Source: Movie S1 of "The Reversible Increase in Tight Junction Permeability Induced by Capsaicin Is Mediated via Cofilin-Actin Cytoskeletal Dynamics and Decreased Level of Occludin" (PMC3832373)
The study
The authors use confluent monolayers of MDCK type II cells (dog kidney epithelium) to study how capsaicin, the pungent compound of chili peppers, acts on tight junctions, the actin cytoskeleton and the epithelial barrier, and compare it with drugs that act directly on actin.

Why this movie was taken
To follow actin live, alongside phalloidin staining of fixed cells. The cells are a stable transfectant expressing GFP-tagged human β-actin (green; brighter means more GFP-actin, which does not by itself separate filamentous from monomeric actin). The monolayer is exposed to 300 µM capsaicin. Single panel, Leica AF6000 fluorescence microscope, 37°C. 51 images at 15 s intervals, from 16 to 29 min after capsaicin was added, so there is no pre-treatment period and no untreated control in the movie. The file has 255 frames, so each image is probably repeated about five times. No printed clock or scale bar; whether frames are single planes or projections is not stated.

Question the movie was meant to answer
Does the distribution of GFP-actin in the monolayer change during capsaicin exposure, and if so where and how?

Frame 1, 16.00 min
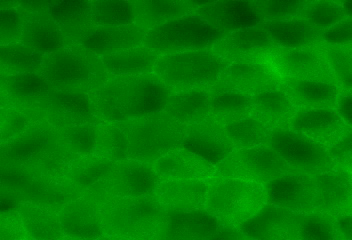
These MDCK cells form a closed epithelial sheet, each joined to its neighbours by tight and adherens junctions. On the inner face of these junctions lies a perijunctional actin belt, linked to tight junctions through scaffolds such as ZO-1 and pulled on by myosin II. In epithelia generally, the belt is steadily rebuilt by polymerisation and severing, and its organisation and tension help set how much solute leaks between cells. The experiment asks whether capsaicin redistributes this actin as it acts on the barrier.

At 16 min of exposure the sheet is still continuous, with no gaps between cells. GFP-actin outlines many cells as thin borders, strongest along a few contacts and at some corners where several cells meet, as expected where junctional filaments concentrate. Much of the reporter is also diffuse in the cytoplasm, probably a mix of monomer, fine cortical filaments and out-of-focus signal. The dark ovals are probably nuclei, which hold little actin. Neighbours differ in brightness, likely through uneven transgene expression or cell height. One intense patch at a contact could be a local actin accumulation or overlapping cell edges.

Capsaicin may already have altered this pattern, so this is a starting point for comparison, not an untreated baseline.

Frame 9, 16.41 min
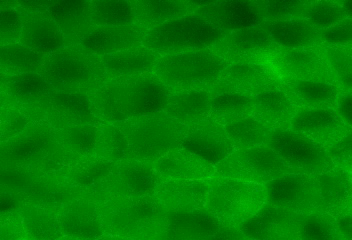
The monolayer holds its architecture over these 25 seconds: every cell keeps its neighbours and outline, no contact opens, and GFP-actin stays split between junctional borders and a diffuse cytoplasmic pool. Many borders look slightly crisper by 16.4 min, including the long contact above the two bright neighbouring cells. Because this sharpening appears across the sheet at once, a small focus shift toward the junctional plane explains it at least as well as actin recruitment; it would need to keep building to count as a response.

Stable borders do not mean static filaments. In other epithelia, junctional actin turns over within seconds to minutes, so a belt can keep its shape while its subunits exchange, and total GFP-actin would not reveal that exchange. The intense patch at one contact also persists, which argues against a seconds-long actin flare but still does not separate a stable accumulation from overlapping cell edges.

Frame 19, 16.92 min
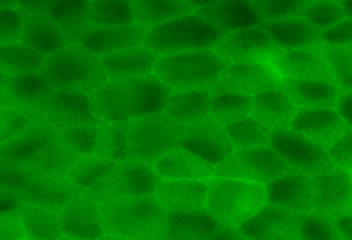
The monolayer stays sealed and keeps the same cell neighbours, with no sign yet that capsaicin is pulling the junctional actin apart or gathering it into a thicker belt. The long GFP-actin-rich contact above the two bright neighbours persists along its length, so this belt segment is holding for at least half a minute.

Elsewhere the changes go in opposite directions: outlines of several cells on the opposite side of the sheet become easier to trace, while the short contact between the two bright neighbours softens and broadens. Fine speckle over some cells, possibly apical microvilli, also fades. Much of this comes in discrete steps between images, so a small focus change through cells of unequal height explains it better than coordinated polymerisation. This strengthens the earlier caution about the sharper borders. Real actin exchange or slight loosening at the short contact remains possible, but would need to persist or progress. The intense patch also remains.

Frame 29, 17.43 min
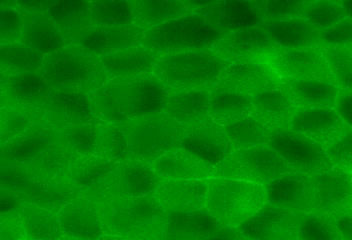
The monolayer again keeps its barrier architecture: no cell changes neighbours or pulls away, and GFP-actin neither leaves the junctional borders nor collects into new bundles. The short contact between the two bright neighbours, which had looked softer, is a distinct line again by 17.4 min. That recovery argues against the progressive loosening I left open earlier and fits a small focus change better, although brief remodelling of the belt cannot be excluded.

The long actin-rich contact above these cells has now held for nearly a minute and a half. If myosin is pulling on this segment, the pull is probably balanced across the junction, since the contact neither shortens nor bends visibly. The intense patch persists too, with its lower end slightly more diffuse, while fine speckle is clearer over some cells. These differences are too small to show a capsaicin response at this stage.

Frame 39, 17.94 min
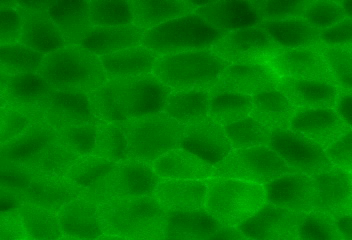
The monolayer shows no directional actin response over these 30 seconds: cells keep their neighbours and shapes, and the junctional belts stay continuous wherever they can be traced. The long contact above the two bright neighbours looks somewhat fainter by 17.9 min, while outlines of several cells elsewhere become easier to follow. The sheet also blurs briefly and recovers between successive images, so focus explains these opposite changes better than actin leaving one junction for others. A real loss from the long contact would have to continue.

The contact still runs nearly straight across the junction between the two cells, consistent with a belt under tension, although shape alone cannot measure it. In other epithelia, drugs that sequester actin monomers can break such belts into clumps within minutes to tens of minutes. No comparable clumping appears here, so any capsaicin effect at this stage is probably subtler, or lies in filament turnover that total GFP-actin cannot report.

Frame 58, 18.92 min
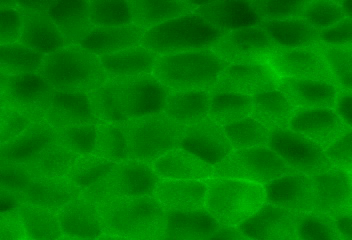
The monolayer keeps its junctional actin in place through nearly three minutes of recording: no cell changes neighbours, no contact opens, and no belt breaks into clumps. The long contact above the two bright neighbours is still a continuous GFP-actin line at 18.9 min, so its earlier fading has not continued into a loss.

Among the small cells in the middle of the sheet, side borders look broader and the bright points where several cells meet are less distinct. These tricellular corners are where belts from adjoining cells anchor, so early loosening could show there first. However, the softening appears in a step between successive images and spares the long contact, so a focus change through cells of unequal height remains likelier.

If capsaicin is already altering filament turnover, for instance by promoting severing, assembly could be keeping pace and leaving the total reporter unchanged. That is a guess this movie cannot test. The intense patch also persists.

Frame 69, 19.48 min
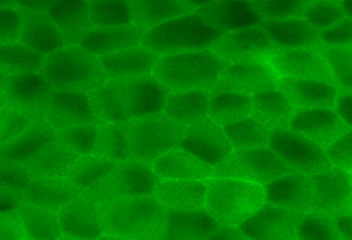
The sheet remains sealed, and the actin at its cell corners appears intact. Among the small cells in the middle, side borders are narrower again by 19.5 min, and the points where several cells meet are easier to pick out. The softening in my last note has therefore largely reversed. Early loosening of the corner anchorage should have persisted or spread, so this recovery favours a focus change, as does the slight sharpening of borders in several other parts of the sheet.

The long contact above the two bright neighbours stays continuous, with no break or clump. The intense patch remains at its contact, a little less intense.

An intact belt does not show that the barrier is unaffected. In other epithelia, tight-junction leak can change through altered junction proteins or myosin activity without visible belt breakdown. Capsaicin could be acting this way here, but GFP-actin alone cannot show it.

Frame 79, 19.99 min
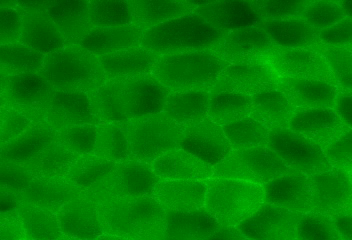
The monolayer keeps its cells, outlines and neighbours, but its junctional actin has not stayed unchanged over these four minutes: borders across the sheet stand out from the adjoining cytoplasm about a third more than at 16 min. The long contact above the two bright neighbours has strengthened further, to roughly 1.7 times its starting contrast, at about the same length. Cell outlines neither shrink nor round up, which argues against a strong, sheet-wide myosin contraction; a modest rise in tension, balanced between neighbours, could leave shapes unchanged.

The sharpening could mean filaments gathering in the belts. However, it appears everywhere and has been slowing, as has a slight sideways drift of the whole sheet, so a specimen settling toward the junctional focal plane explains it at least as well. Within this last half-minute the small middle cells give mixed signals: one side border is crisper and the next softer, which fits small focus or actin fluctuations rather than steady loosening. The intense patch stays at its contact without spreading along neighbouring junctions.

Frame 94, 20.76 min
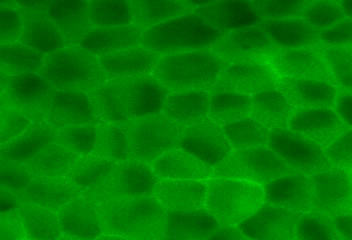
The monolayer keeps its belts in place while its borders slowly become more distinct, now for nearly five minutes. Cells hold their shapes and neighbours, and the long contact above the two bright neighbours stays continuous and as bright as half a minute ago. The short contact between those two cells softens slightly, while borders of the small middle cells and of several cells on the far side of the sheet become easier to trace. The local dip can be focus noise; the general gain runs in one direction, through gradual settling of focus or real gathering of junctional actin.

In other work on MDCK II cells, capsaicin causes dephosphorylation, and so activation, of the filament-severing protein cofilin within 10 min, recovering after about an hour [PMC5797179]. If this is happening here, it has not visibly broken the belts. Regrowth from severed ends could maintain them, but that is a guess. The intense patch stays at its contact, somewhat dimmer, without spreading.

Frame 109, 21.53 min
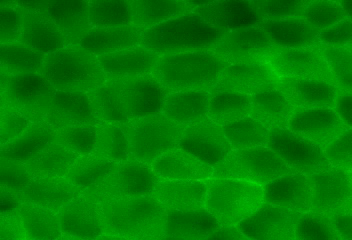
The monolayer continues to hold its junctional actin, and five and a half minutes into the recording no belt has broken, thickened or lost its place. The short contact between the two bright neighbours, which had softened, is a distinct line again by 21.5 min, and the small cell above the left one has a clearer outline. Borders among the small middle cells soften slightly over the same period. These changes reverse earlier ones, so they still point to focus rather than belt repair or loosening.

The probable nuclei also stay dark, with no GFP-actin rods or general filling. In other cells, stresses such as heat shock or ATP depletion can drive actin and active cofilin into nuclear rods. Nothing that coarse is visible here, so if capsaicin is activating cofilin, its effect is probably confined to filament turnover, though fine rods could be missed. The intense patch stays in place, slightly more diffuse.

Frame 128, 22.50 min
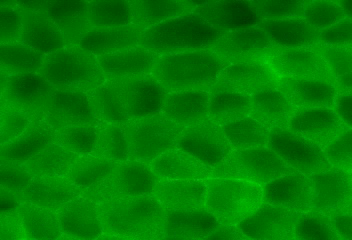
The monolayer shows no breakage or clumping of its belts after six and a half minutes of recording, and the slow sheet-wide sharpening of borders is levelling off. A local change goes the other way: in the short border running from the small cell above the left bright neighbour down to the long contact, the GFP-actin line fades over the minute and is diffuse by 22.5 min. In other epithelia, cells can swap neighbours by shrinking a short junction under myosin tension, but this border's ends do not visibly draw together, so it is not shortening. The belt could be locally losing filaments, which would matter only if the fading continues.

Outlines of several cells toward the far left of the sheet are easier to follow, including the large rounded cell, so a small focus tilt or shift remains the likelier cause of this local fading. The long contact stays continuous, though its right end is slightly weaker, and the intense patch stays in place, so nothing suggests a sheet-wide loss of belt actin.

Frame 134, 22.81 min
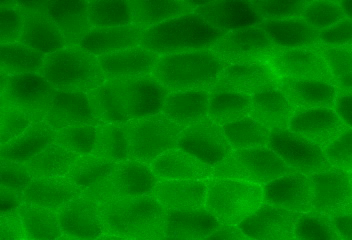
The monolayer keeps its neighbours and outlines over these 20 seconds, and the long contact above the two bright neighbours remains continuous, but its right half dims by about a tenth relative to the cytoplasm beside it. The left half keeps its brightness and looks a little more beaded. Uneven filament loss along the belt could look like this, but so could a small focus change, and borders elsewhere keep their contrast. The fading short border beside it has not opened or visibly shortened, so neither belt failure nor neighbour exchange is supported.

A small, GFP-actin-poor spot in the cell just above and to the left of the intense patch remains where it has been since early in the recording, so it is not a new event. It could be a vesicle or vacuole displacing cytoplasm; actin disassembly is only a guess. The intense patch stays in place but its lower end is more diffuse, without new actin accumulating nearby.

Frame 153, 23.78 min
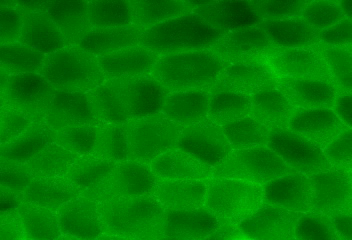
The monolayer keeps its cell outlines and junctions, and the left half of the long contact above the two bright neighbours is a smooth line again by 23.8 min. The beading in my last note has thus reversed, so it was probably not filament loss. The right half of the same contact keeps weakening: it now stands out about a quarter less than at 21.3 min, and the cytoplasmic GFP-actin haze in the right bright cell spreads and dims. The sheet blurs briefly around 23.4 min, but other borders regain their contrast afterwards, so a passing focus shift does not explain this local decline. Loss of belt actin, a slow local change in height and bleaching of this bright region remain possible.

The GFP-actin-poor patch in the left bright cell, beside the short contact, present since early in the recording, is easy to see. It could be a vacuole or the edge of the nucleus; without a membrane or nuclear marker, actin loss is not the preferred reading. The earlier small dark spot near the intense patch persists without enlarging. GFP-actin also brightens below the right bright cell, too recently to call recruitment.

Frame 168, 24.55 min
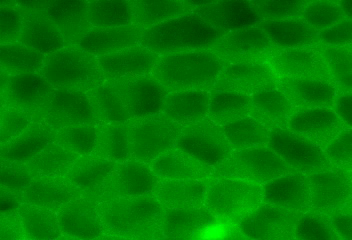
The monolayer's junctions stay closed, but a compact, very GFP-actin-rich body has come into view below the two bright neighbours. It enters past the edge of the recorded area, grows brighter until about 24.2 min, then shifts as one piece toward the left bright neighbour's side by 24.4 min. Actin assembling at a junction should follow a cell border, whereas this body has soft edges, lies across cell outlines and moves while they stay put. It is therefore probably a rounded, detached cell or fragment lying above the sheet. Extrusion of a local cell is less likely, since no neighbours visibly converge around it, though part of the area is out of view. The brightening I noted below the right bright cell was probably its first glow, not recruitment.

The long contact continues to fade: its right half stays well below its earlier contrast and its left half now weakens by about a sixth. It is still continuous, while borders elsewhere hold, so this is a local change rather than a sheet-wide blur. The intense patch is narrower, with less surrounding haze.

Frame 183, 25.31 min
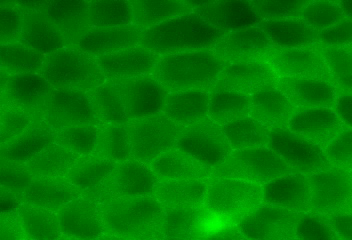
The GFP-actin-rich body keeps advancing over the monolayer, toward the lower end of the short contact between the two bright neighbours, while the cells around it hold their borders and positions. It covers only about a fifth of a cell width in 45 seconds and becomes rounder, dimmer and more diffuse. This supports a rounded cell or fragment resting on or just above the sheet, probably drifting or loosely attached, since a cell squeezed out from within should draw its neighbours inward. The glow along the lower edges of the two bright cells is probably its out-of-focus light, not actin recruited to their junctions.

Elsewhere the belts persist. The long contact is continuous but now stands out about a third less than at its strongest, near 21.3 min, and the short contact remains traceable. Fine speckle and several corners soften together by 25.3 min, and the small dark spot near the intense patch is fainter, which fits a focus shift better than actin disassembly. Apart from the gradual border sharpening, corners and borders have kept about the same balance since 22 min, so no coarse response to capsaicin is evident yet.

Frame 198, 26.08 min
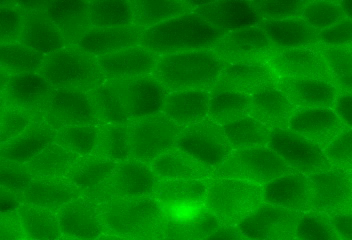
The monolayer now shows a change at its cell corners. At most points where several cells meet, also far from the bright body, GFP-actin stands out from the adjoining two-cell borders roughly a fifth more than 45 seconds ago, while border contrast hardly changes. In fixed MDCK II cells, capsaicin lowers perijunctional F-actin along two-cell borders and leaves actin-rich spots at tricellular junctions [PMC5797179], so this could be the start of such a redistribution. A slow focus shift toward the corner plane could look similar; the small dark spot near the intense patch is also clearer again. The long contact stays continuous, without further fading.

The GFP-actin-rich body moves on past the lower end of the short contact to the lower border of the left bright neighbour, covering more than half a cell width in 45 seconds while the cells beneath keep their places. MDCK cells in a confluent sheet usually move far more slowly, so passive drift of a detached cell or fragment fits better than crawling or extrusion. The glow along the right bright neighbour's lower edge fades behind it, and an intact border reappears, which supports stray light rather than actin recruitment.

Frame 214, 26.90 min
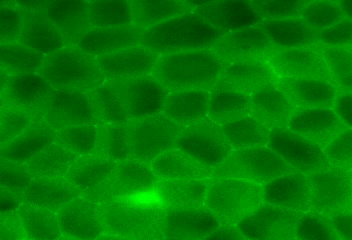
The GFP-actin-rich body keeps travelling over the monolayer and now changes shape as it goes. It crosses close to a cell width in 50 seconds, fastest at first, then slows. It turns angular, rounds up, and by 26.9 min draws out into a tapered tip along its direction of travel, over the border between the left bright neighbour's next two cells. A passively drifting fragment could deform or turn like this, but the tip and repeated reshaping make active motility more plausible than I allowed. One guess is a loosely attached, amoeboid-like cell driven by cortical actin and myosin; an actin wave inside one cell is unlikely, because the body crosses cell outlines.

The cells beneath it keep their places, so the body's passage is a local event with nothing linking it to capsaicin. Across the sheet, corners keep gaining: their GFP-actin excess over the adjoining borders is now about 30% above that at 25.3 min, while border contrast has risen only slightly. This continues the possible redistribution toward tricellular junctions, although a slow focus change is still a rival. The long contact stays continuous.

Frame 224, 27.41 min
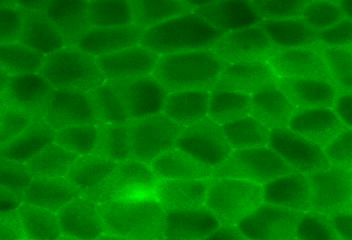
The GFP-actin-rich body nearly stalls beside the left bright neighbour, shifting only a small fraction of a cell width in 30 seconds after crossing almost a whole cell. It keeps its tapered tip until about 27.1 min, then shifts slightly toward the cell above. By 27.4 min it is shorter, softer and dimmer, and the tip has faded. Since the tip did not lead to further advance, the case for active motility in my last note is weaker; a soft fragment settling, turning or leaving the focal plane fits as well. Its flat trailing edge lines up with the left bright neighbour's border, so it may be held there, above or even below the sheet; the movie does not show its depth.

As its glow weakens, a corner point beside it and the upper border of the large cell below become traceable, so their junctional actin was probably masked rather than newly assembled. Elsewhere the corners keep the prominence they have gained since about 25.3 min, with only a small further rise, and the belts, including the long contact, stay continuous.

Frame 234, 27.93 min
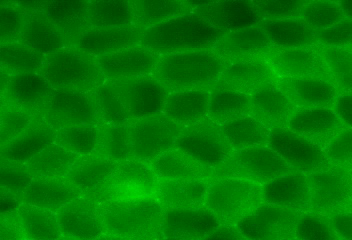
The GFP-actin-rich body stays beside the left bright neighbour but loses its compact form. It dims in steps from about 27.6 min, and by 27.9 min it is a broad, weak glow reaching up into the small cell above. Losing brightness while spreading fits a body leaving the focal plane, or a soft fragment flattening. Actin disassembling into diffusible monomer could look similar, but the body has already crossed several cell outlines, so it is unlikely to be one cell's own filament store.

As the glow weakens, the upper border of the large cell below reappears as a continuous line ending in a distinct corner point. This strengthens the view that its junctional actin was masked, not newly built.

The long contact persists. Corners and borders soften slightly together, as does the intense patch, which fits a brief focus change. Even so, corners across the sheet stay clearly more prominent than before 25.3 min, so their gain has not reversed. That would fit actin building up at tricellular junctions under capsaicin, but the movie has no untreated sheet to compare.

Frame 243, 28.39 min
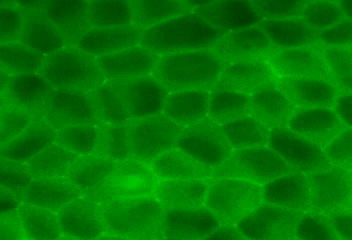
The GFP-actin-rich body shifts again, in one step between successive images at about 28.1 min, then stays put. It leaves the upper border of the large cell below and comes to lie over the middle of the small cell above, a move of only a small fraction of a cell width. The border it leaves stays behind as a thin, continuous GFP-actin line with its corner point in place. The body and the belt are therefore separate structures, and the belt was masked rather than dismantled or rebuilt.

The body also regains a compact oval core within a weaker halo, so my reading of it as steadily flattening or dispersing now looks less likely, as does firm attachment at that border. A loosely held fragment turning or drifting fits, though weak motility remains possible.

Cell corners across the sheet regain the contrast they lost in the brief softening, so their earlier gain over two-cell borders holds. The long contact and the other belts persist.

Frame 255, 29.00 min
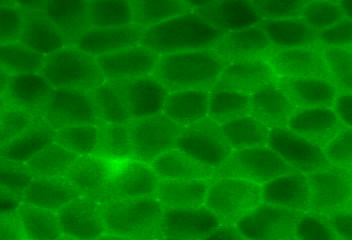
The GFP-actin-rich body moves again in two quick steps. By about 28.5 min it has shifted from the middle of the small cell to its upper border as a broad glow. In the last image, taken near 28.7 min, it has condensed into a brighter wedge at the corner with the cell to the left. The wedge's flat edge follows the upper border and its point runs down between the two cells' dark, probably nuclear areas. Such a close fit makes a soft body wedged between or beneath cells more plausible than I allowed when favouring one lying above the sheet. The repeated stops and reshaping also revive active motility, though depth and cause remain unknown.

The small cell's dark area reappears and its neighbours stay put, so the body did not visibly disrupt them. The long contact and other belts stay continuous, and corners across the sheet keep the extra GFP-actin prominence gained since 25.3 min. The sheet therefore ends with junctional actin more weighted to tricellular points than at 16 min, as reported for capsaicin in fixed cells [PMC5797179], though slow focus change is not excluded.

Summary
In MDCK sheets, perijunctional actin belts meet at multicellular corners, and their tension and turnover influence tight-junction leak. From 16 to 29 min of capsaicin, the sheet stays closed, cells keep their neighbours, and no belt visibly breaks or clumps. Brief softenings of borders reverse within one or two images, as small focus shifts would.

Under this noise the actin pattern changes in two phases. From 16 to about 22 min, borders stand out progressively more from the cytoplasm, by nearly half, slowing as a slight drift of the whole sheet also slows; settling into focus may explain much of this. From about 25.3 to 27.5 min, corners gain over their adjoining borders by about a third while border contrast rises little, and they hold this to the end. The long GFP-actin-rich contact follows its own course: it strengthens to about 21.3 min, loses a third of its contrast by 25.1 min, then stays weak but continuous.

From about 23.6 min a GFP-actin-rich body enters, crosses several cell outlines in bursts, and lies wedged near a corner in the last image. Underlying borders reappear behind it, so it masked rather than dismantled them.

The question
Yes, in part. GFP-actin becomes relatively more prominent at multicellular corners, across the sheet and mainly after 25.3 min: about four in five of 66 corners gained over their borders. In fixed MDCK II cells, capsaicin lowers perijunctional F-actin at bicellular junctions and leaves actin-rich regions at tricellular ones, with cofilin activated within 10 min [PMC5797179]. The corner gain agrees with that. Loss along two-cell borders is less certain here: one long contact clearly fades, but most borders dim only slightly, no more than the field as a whole, so bleaching could explain it.

Focus remains the main rival. The brief blurs do not shift the corner-to-border balance nearly as much, but artificially softening the late images largely restores the earlier look, so a slow focal change could contribute. Without a pre-treatment period or untreated control, the movie cannot attribute the change to capsaicin or exclude changes before 16 min. Total GFP-actin cannot report filament turnover or barrier leak.

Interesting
1. Corners gain late, after the long contact has already faded. Severing along borders could free actin that reassembles at corners, but the movie does not show this transfer. I am fairly confident of the changed pattern, less of its cause. Focus-locked stacks with a tricellulin marker, vehicle controls and a cofilin block would test it.

2. The travelling GFP-actin-rich body moves at up to about a cell width per minute, stops and reshapes without displacing its neighbours. It could be a detached fragment or a motile cell above, between or beneath the sheet. I am confident that it moves, but unsure what it is. Confocal stacks with membrane and nuclear markers, with and without capsaicin or a myosin inhibitor, would test this.

3. The intense patch, a broad streak at 16.0 min, loses about half its bright area and narrows mainly to corner points by 29.0 min. It may be a resolving actin accumulation, or overlapping edges leaving focus. I am fairly sure it narrows, but not why. F-actin and membrane labels in repeated stacks would separate these.

